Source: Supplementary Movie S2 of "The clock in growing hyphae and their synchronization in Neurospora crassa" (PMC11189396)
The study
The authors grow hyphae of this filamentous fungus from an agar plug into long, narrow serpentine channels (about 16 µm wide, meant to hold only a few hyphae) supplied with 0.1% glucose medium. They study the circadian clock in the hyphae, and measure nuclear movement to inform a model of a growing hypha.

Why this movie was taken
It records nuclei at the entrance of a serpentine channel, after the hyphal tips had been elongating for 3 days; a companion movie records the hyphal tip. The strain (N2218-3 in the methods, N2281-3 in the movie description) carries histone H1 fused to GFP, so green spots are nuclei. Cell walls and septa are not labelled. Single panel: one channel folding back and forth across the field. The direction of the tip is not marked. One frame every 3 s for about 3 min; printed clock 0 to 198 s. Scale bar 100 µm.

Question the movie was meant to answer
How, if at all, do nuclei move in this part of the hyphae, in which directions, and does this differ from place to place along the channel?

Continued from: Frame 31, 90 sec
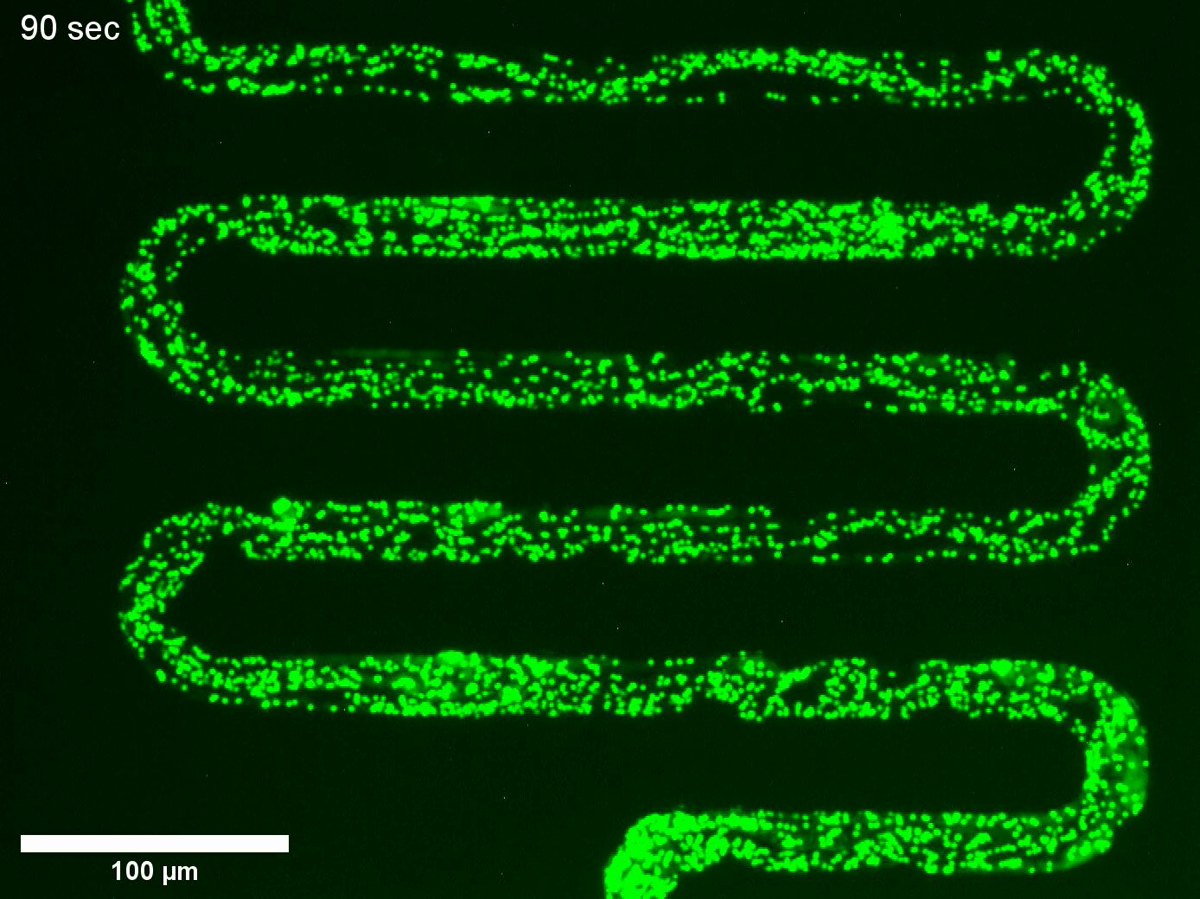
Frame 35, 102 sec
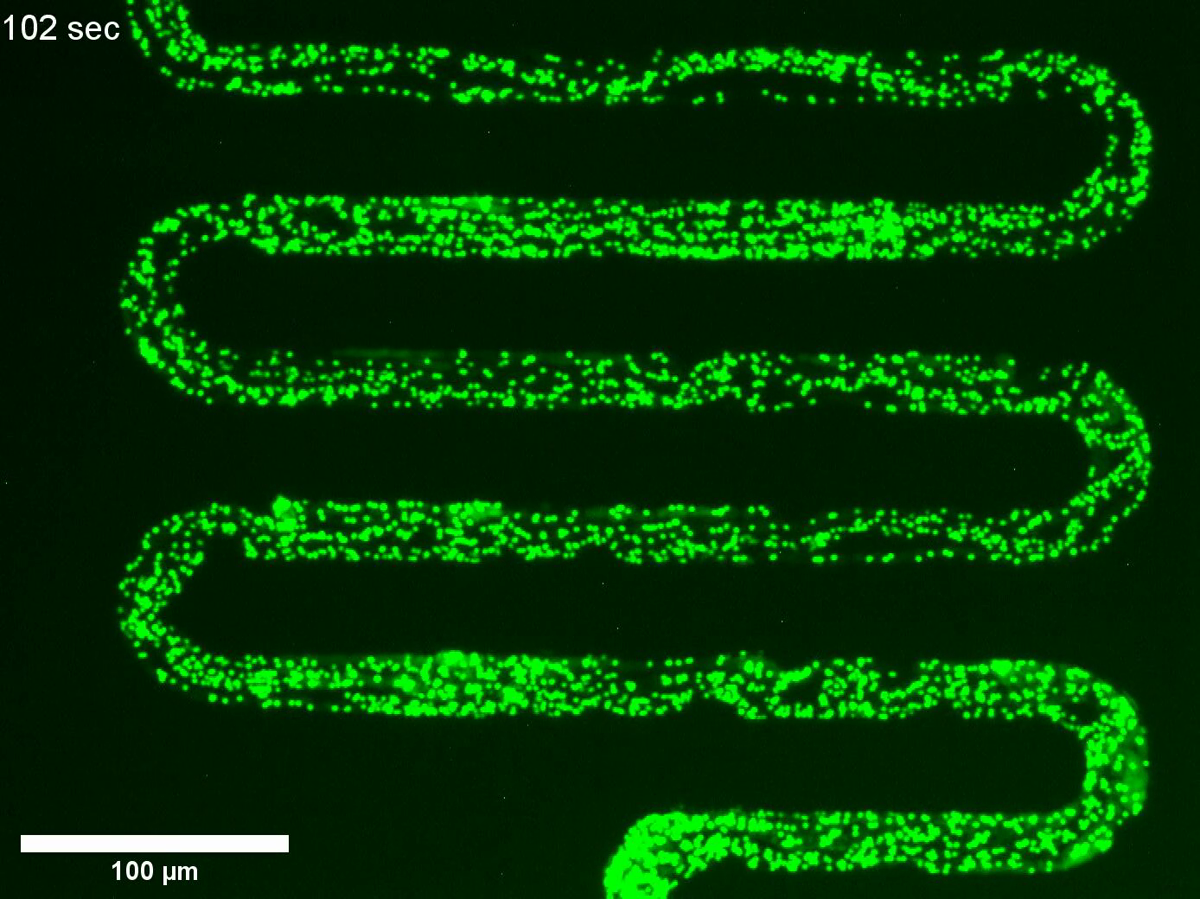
The hyphae keep most nuclei near their old positions, but the ring in the second right-hand bend has broken up. Nuclei still outline it for about 6 s, then by 102 s cross its hazy centre as an oblique band. The haze itself does not fade, so a vacuole could remain while nuclei slide above or below it; a short-lived arrangement of nuclei in overlapping hyphae is as likely.

In the third run, an isolated pair of lower-wall nuclei stays within about 2 µm, and a nucleus at the upper wall is equally still, while a curved file between them and the lower wall straightens into an oblique one. The cytoplasm is therefore locally mobile beside anchored or stagnant nuclei, with no sweep along the channel.

Nuclei also pack into a compact cluster where the second left-hand bend enters the fifth run. The cluster has a straight transverse edge that followed nuclei do not cross, so a septum probably holds them there while they wander on one side of it. The second-run patch widens away from the first right-hand bend, yet its edge facing that bend stays fixed, again favouring local redistribution over bulk flow.

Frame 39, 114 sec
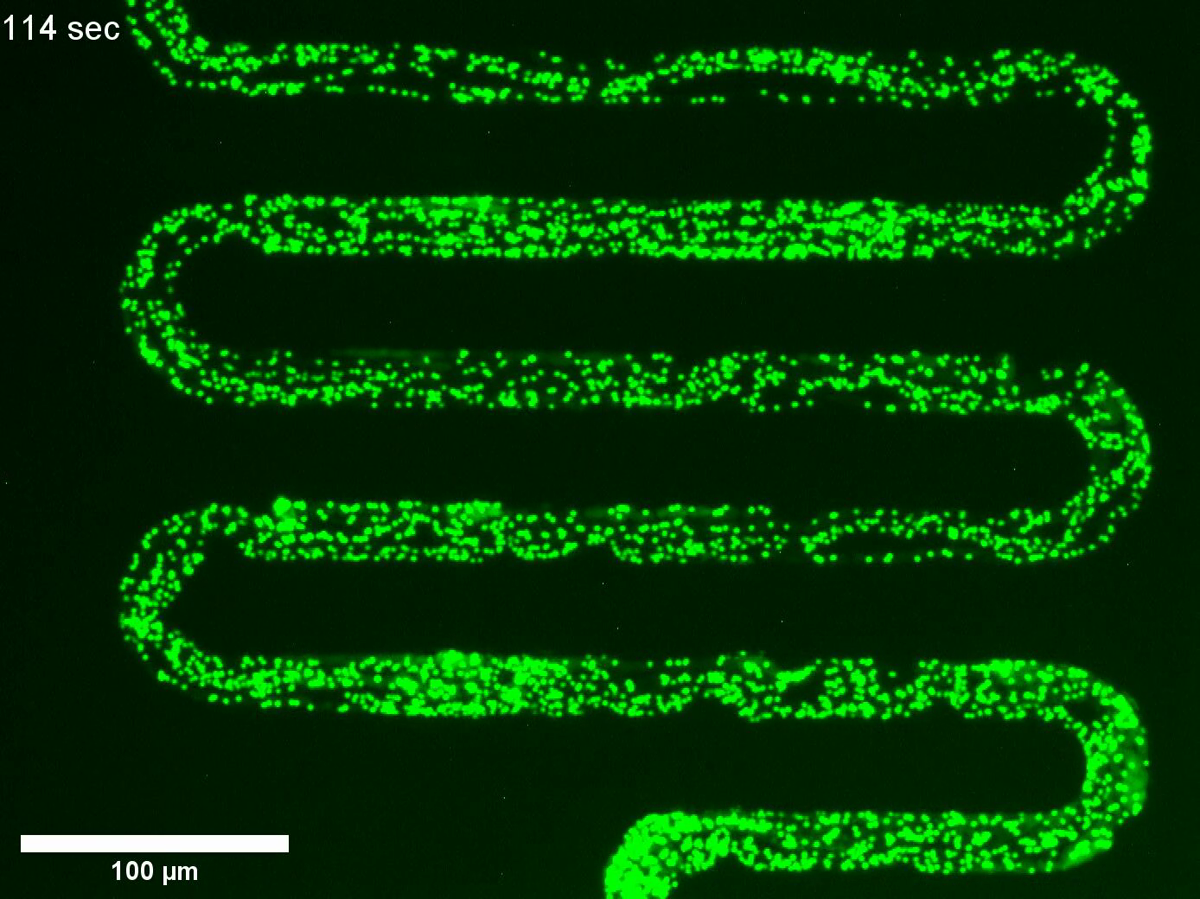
The hyphae keep nuclei shuttling locally, and separations again open and close without material moving on. In the fourth run, a transverse gap about 5 µm wide opens just before the sparser stretch, yet nuclei on its bend-facing side stay within 2-3 µm. A similar break appears in the top run where converging files had been continuous. Nuclei drawing apart within each hypha would explain both, through opposing motor pulls or a small vacuole slipping between them; passage of a sustained stream would not.

In the third run, the upper nuclei hold their end point, now marked by a hazy transverse edge, while lower nuclei continue past it. This modestly favours a septum or hyphal end in one of the side-by-side hyphae, although walls are unlabelled.

The compact cluster entering the fifth run has loosened, so any converging drift was brief. In the second right-hand bend, the haze remains though the ring has gone, so it need not mark the vacuole I proposed.

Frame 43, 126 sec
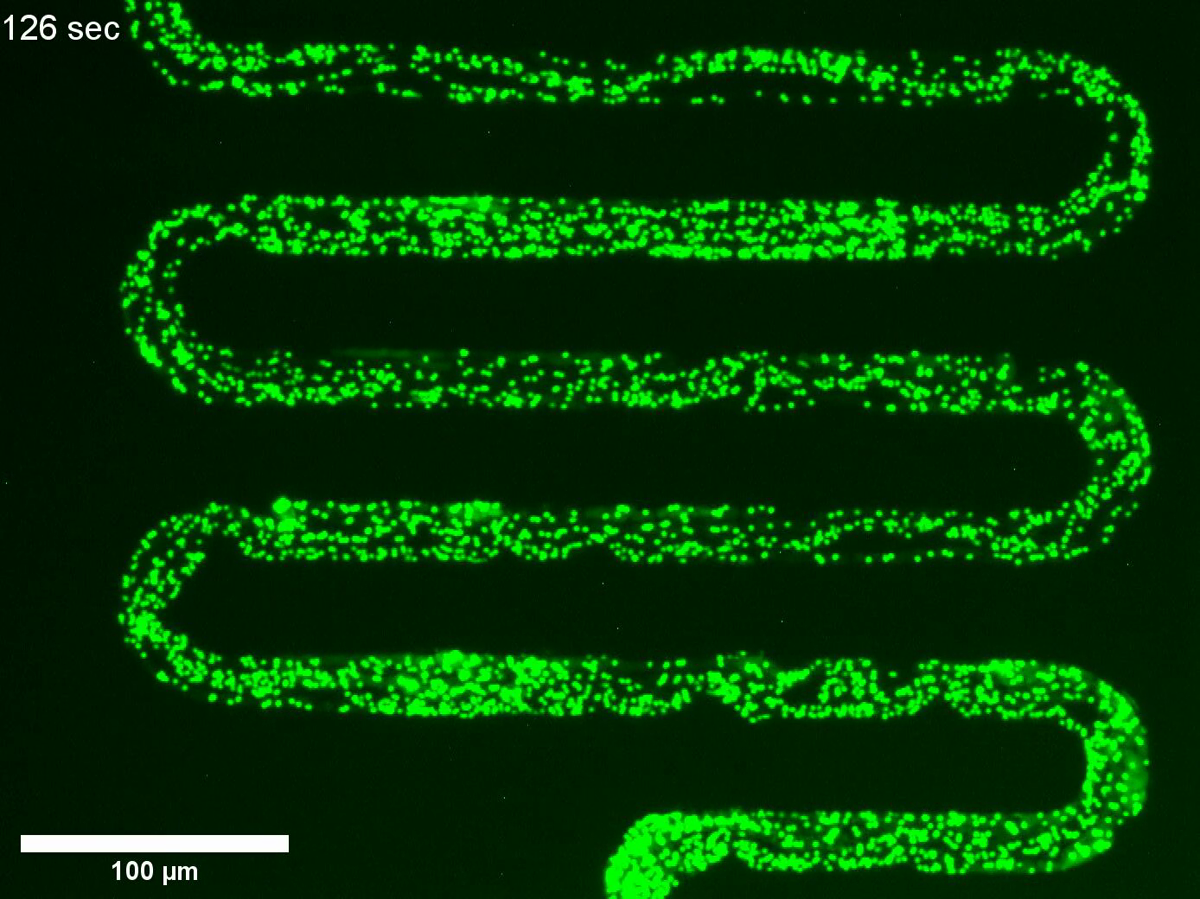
The hyphae close the gaps they opened earlier and keep their nuclei jostling around fixed boundaries. In the fourth run, nuclei now bridge most of the transverse gap. In the top run they bridge the break at 120 s, some drawn out into streaks several micrometres long, though a narrow break is left at 126 s. Stretched nuclei suggest a brief pull by microtubule motors or unusually quick movement during the exposure. Refilling this quickly argues against septal blocks at either place and fits short individual excursions or small reversing drifts.

The dense second-run patch behaves differently. Nuclei inside it change spacing, yet its straight edge facing the first right-hand bend moves less than about 2 µm over 12 s. A septum with a narrowed or plugged pore could maintain such a density step, as could the end of an overlapping hypha. Well inside the patch, a narrow transverse break becomes clear by 120 s and does not travel, so nuclei there are not streaming past either.

In the third run, nuclei form a short oblique file reaching the lower wall, while an isolated lower-wall nucleus nearby holds still, again indicating anchoring or stagnant cytoplasm beside mobile cytoplasm.

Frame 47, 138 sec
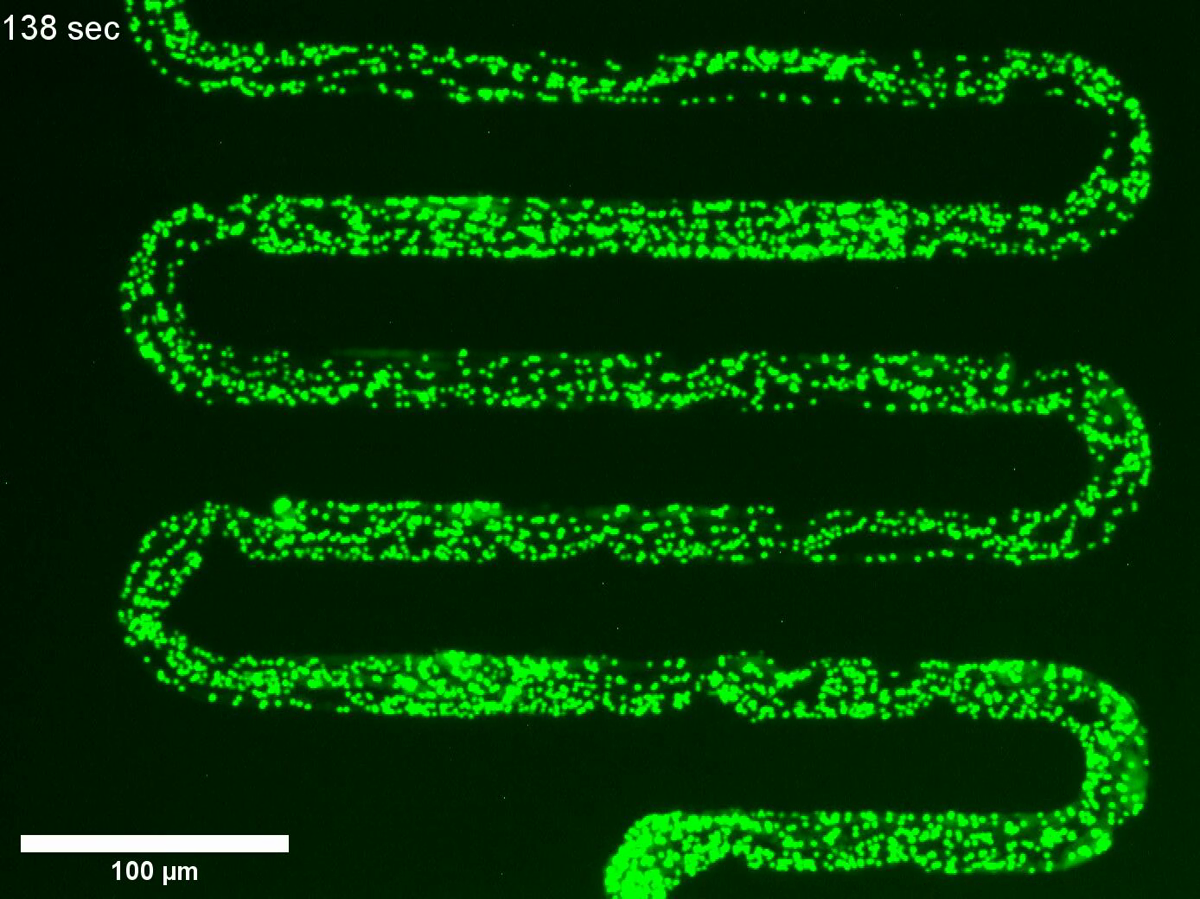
The hyphae loosen a crowded file of nuclei while neighbouring features stay fixed, so mobile and immobile material still lie side by side. Nuclei along the lower wall of the second run form an almost solid band until about 132 s, then separate into more distinct spots by 138 s. The hazy upper-wall patch in the same run stays within about 1 µm, and the dense edge facing the first bend within a few micrometres. Spreading without displacement fits motor pulls or weak shear better than a stream.

The bright clump where the fourth run leaves the second left-hand bend now seems to have two parts: its round core stays put, but nuclei beneath it thin out. The core is probably trapped in a stalled or degenerating pocket, with ordinary nuclei moving past it.

In the third run, one upper-wall nucleus holds its place throughout while nuclei below it rearrange. Farther along the fourth run, two files still enclose a lens-shaped empty lane, probably a long vacuole or the boundary between hyphae.

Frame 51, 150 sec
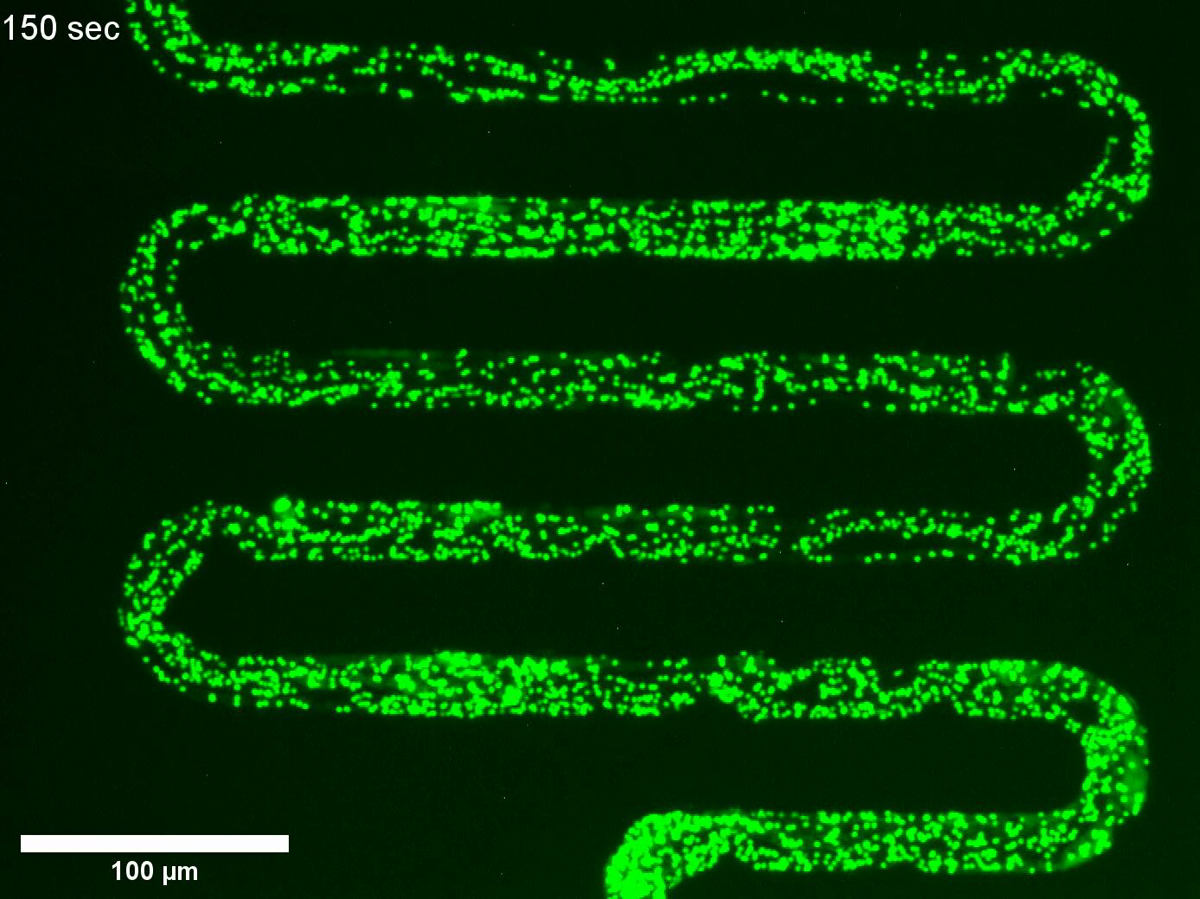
The hyphae reopen a gap in the fourth run at the place where one formed and closed earlier. Nuclei bordering the lens-shaped lane draw back toward the second right-hand bend and end in a rounded front, leaving about 7 µm nearly empty by 150 s. Those on the other side keep their end point. A septum is nevertheless unlikely: nuclei have repeatedly wandered through this stretch in the preceding two minutes, and similar gaps have opened and closed elsewhere along the same hypha. Random spacing of a few nuclei in a narrow tube would leave such gaps, as would a small vacuole. The lens-shaped lane has stayed empty between two files and is probably space between neighbouring hyphae.

Nearby, an arch-shaped notch on the fourth run's lower wall stays within about 2 µm while the nuclei around it change spacing, so it is probably the outline of a bending hypha. In the third run, a short transverse row of nuclei likewise holds position, as does the isolated upper-wall nucleus. The retreat is therefore local, without channel-wide transport.

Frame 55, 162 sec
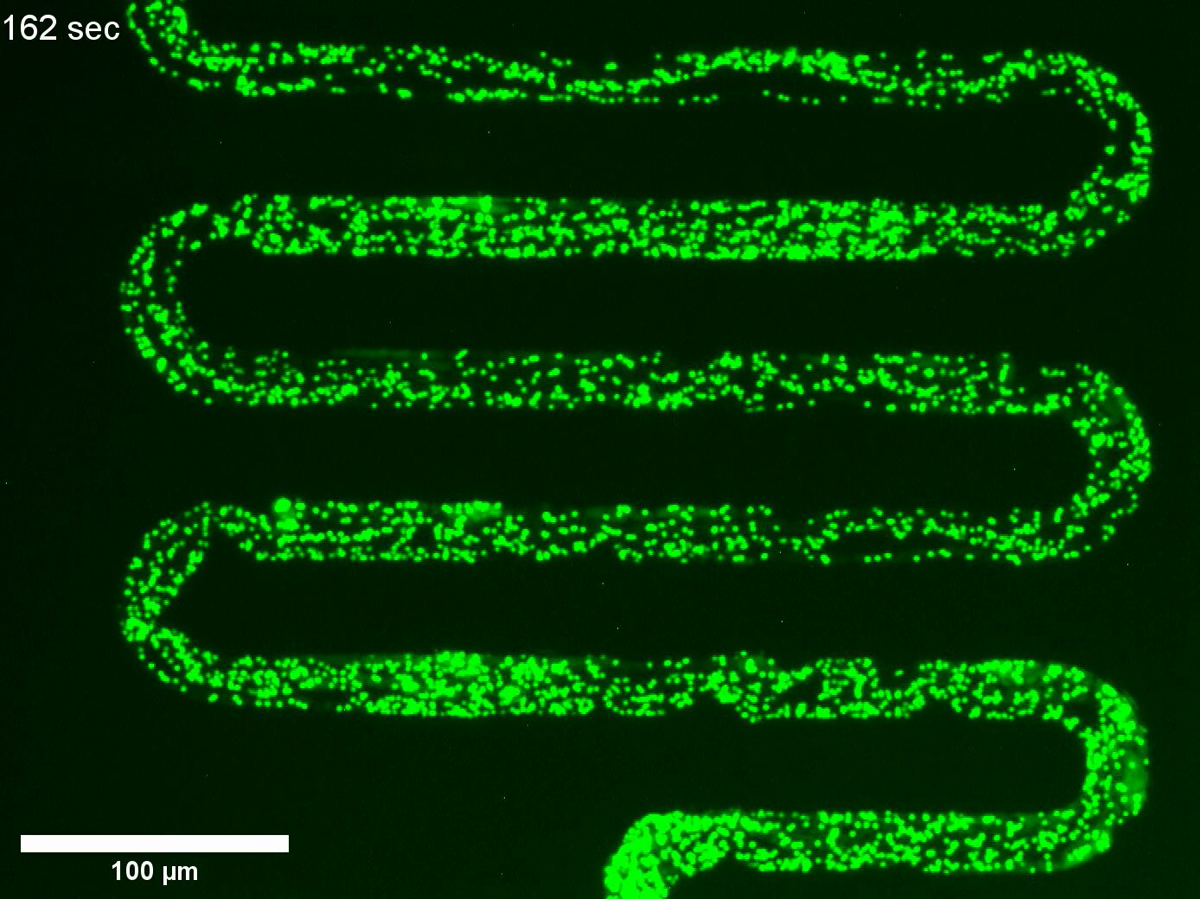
The hyphae refill the fourth-run gap again, so nuclei pass freely through this site. The rounded front breaks up by 162 s, its nuclei mix with those from the other side, and the lens-shaped lane behind it loses its crisp outline. The opening and closing fit nuclei wandering back and forth in a continuous narrow hypha; neither flank shows a displacement larger than its scatter, and no barrier is needed.

In the second left-hand bend, nuclei extend the inner-wall file toward the fourth run and complete an oblique line across the former gap. Cytoplasm is probably continuous there, though a crossing hypha could look the same.

Nearby, the round core of the bright clump and an isolated upper-wall nucleus in the third run hold still, while that run's crowded lower-wall file loosens. The third run's short transverse row, which I called stationary, has now dispersed, so it was only briefly held. No channel-wide direction emerges.

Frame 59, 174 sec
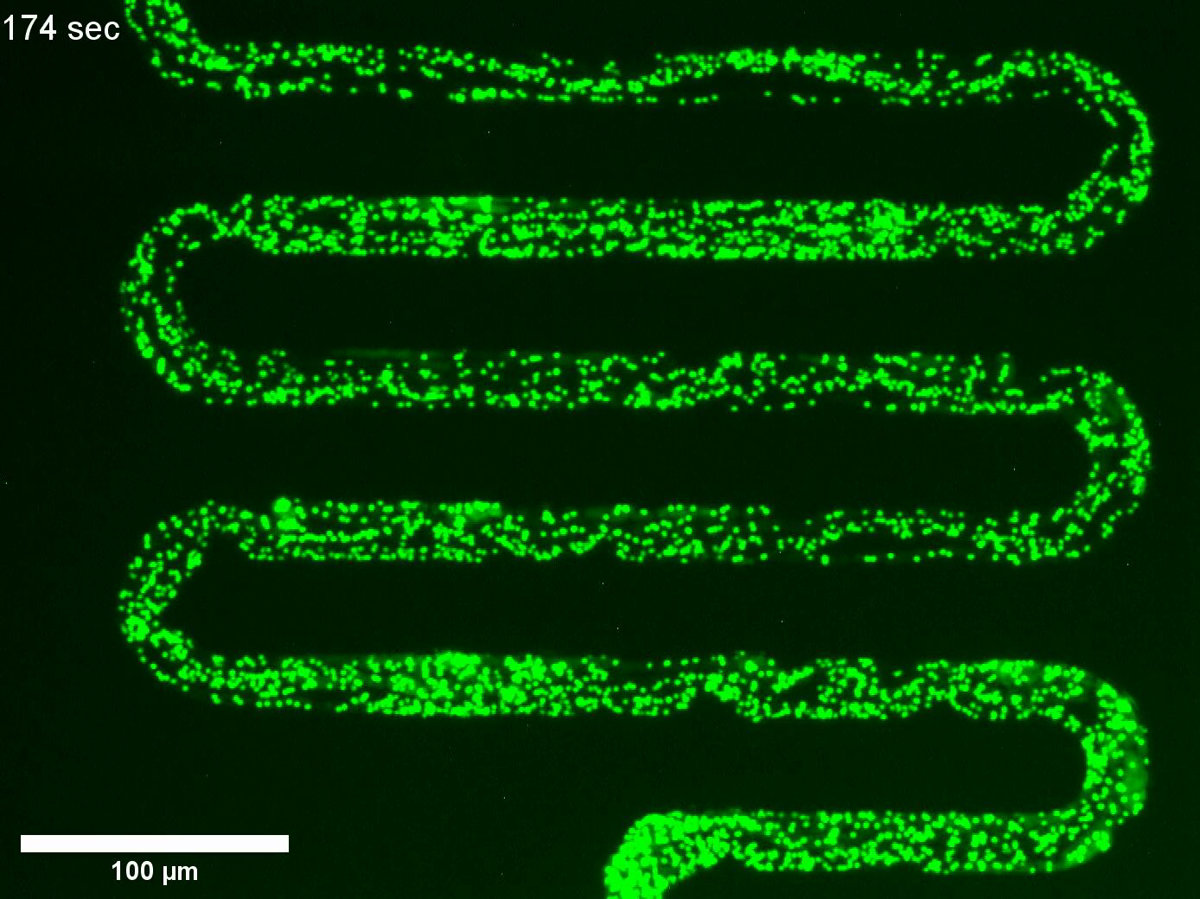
The hyphae again move nuclei aside in the second right-hand bend, clearing the view of a hazy pocket about 10 µm across. By 168 s nuclei border the haze on both sides and bunch against the inner wall, an arrangement that lasts to 174 s. The haze has kept the same place and nearly the same strength since the start, so only the nuclei around it come and go, probably passing above or below. That steadiness makes a large vacuole more plausible; without a vacuole marker, an out-of-focus neighbouring hypha remains possible.

In the first right-hand bend, a few nuclei line up along the inner wall, some drawn out along the file. They occupy the same thin lane that has carried a single file at other times, so a narrow hypha probably aligns them, and microtubule pulling or squeezing may stretch them; direction remains unclear. In the second left-hand bend, the line crossing the former gap loosens.

Meanwhile the third run's upper nuclei keep their end point, and the compact group within the second-run patch hardly moves. Rearrangement therefore remains confined to separate sites, without net transport.

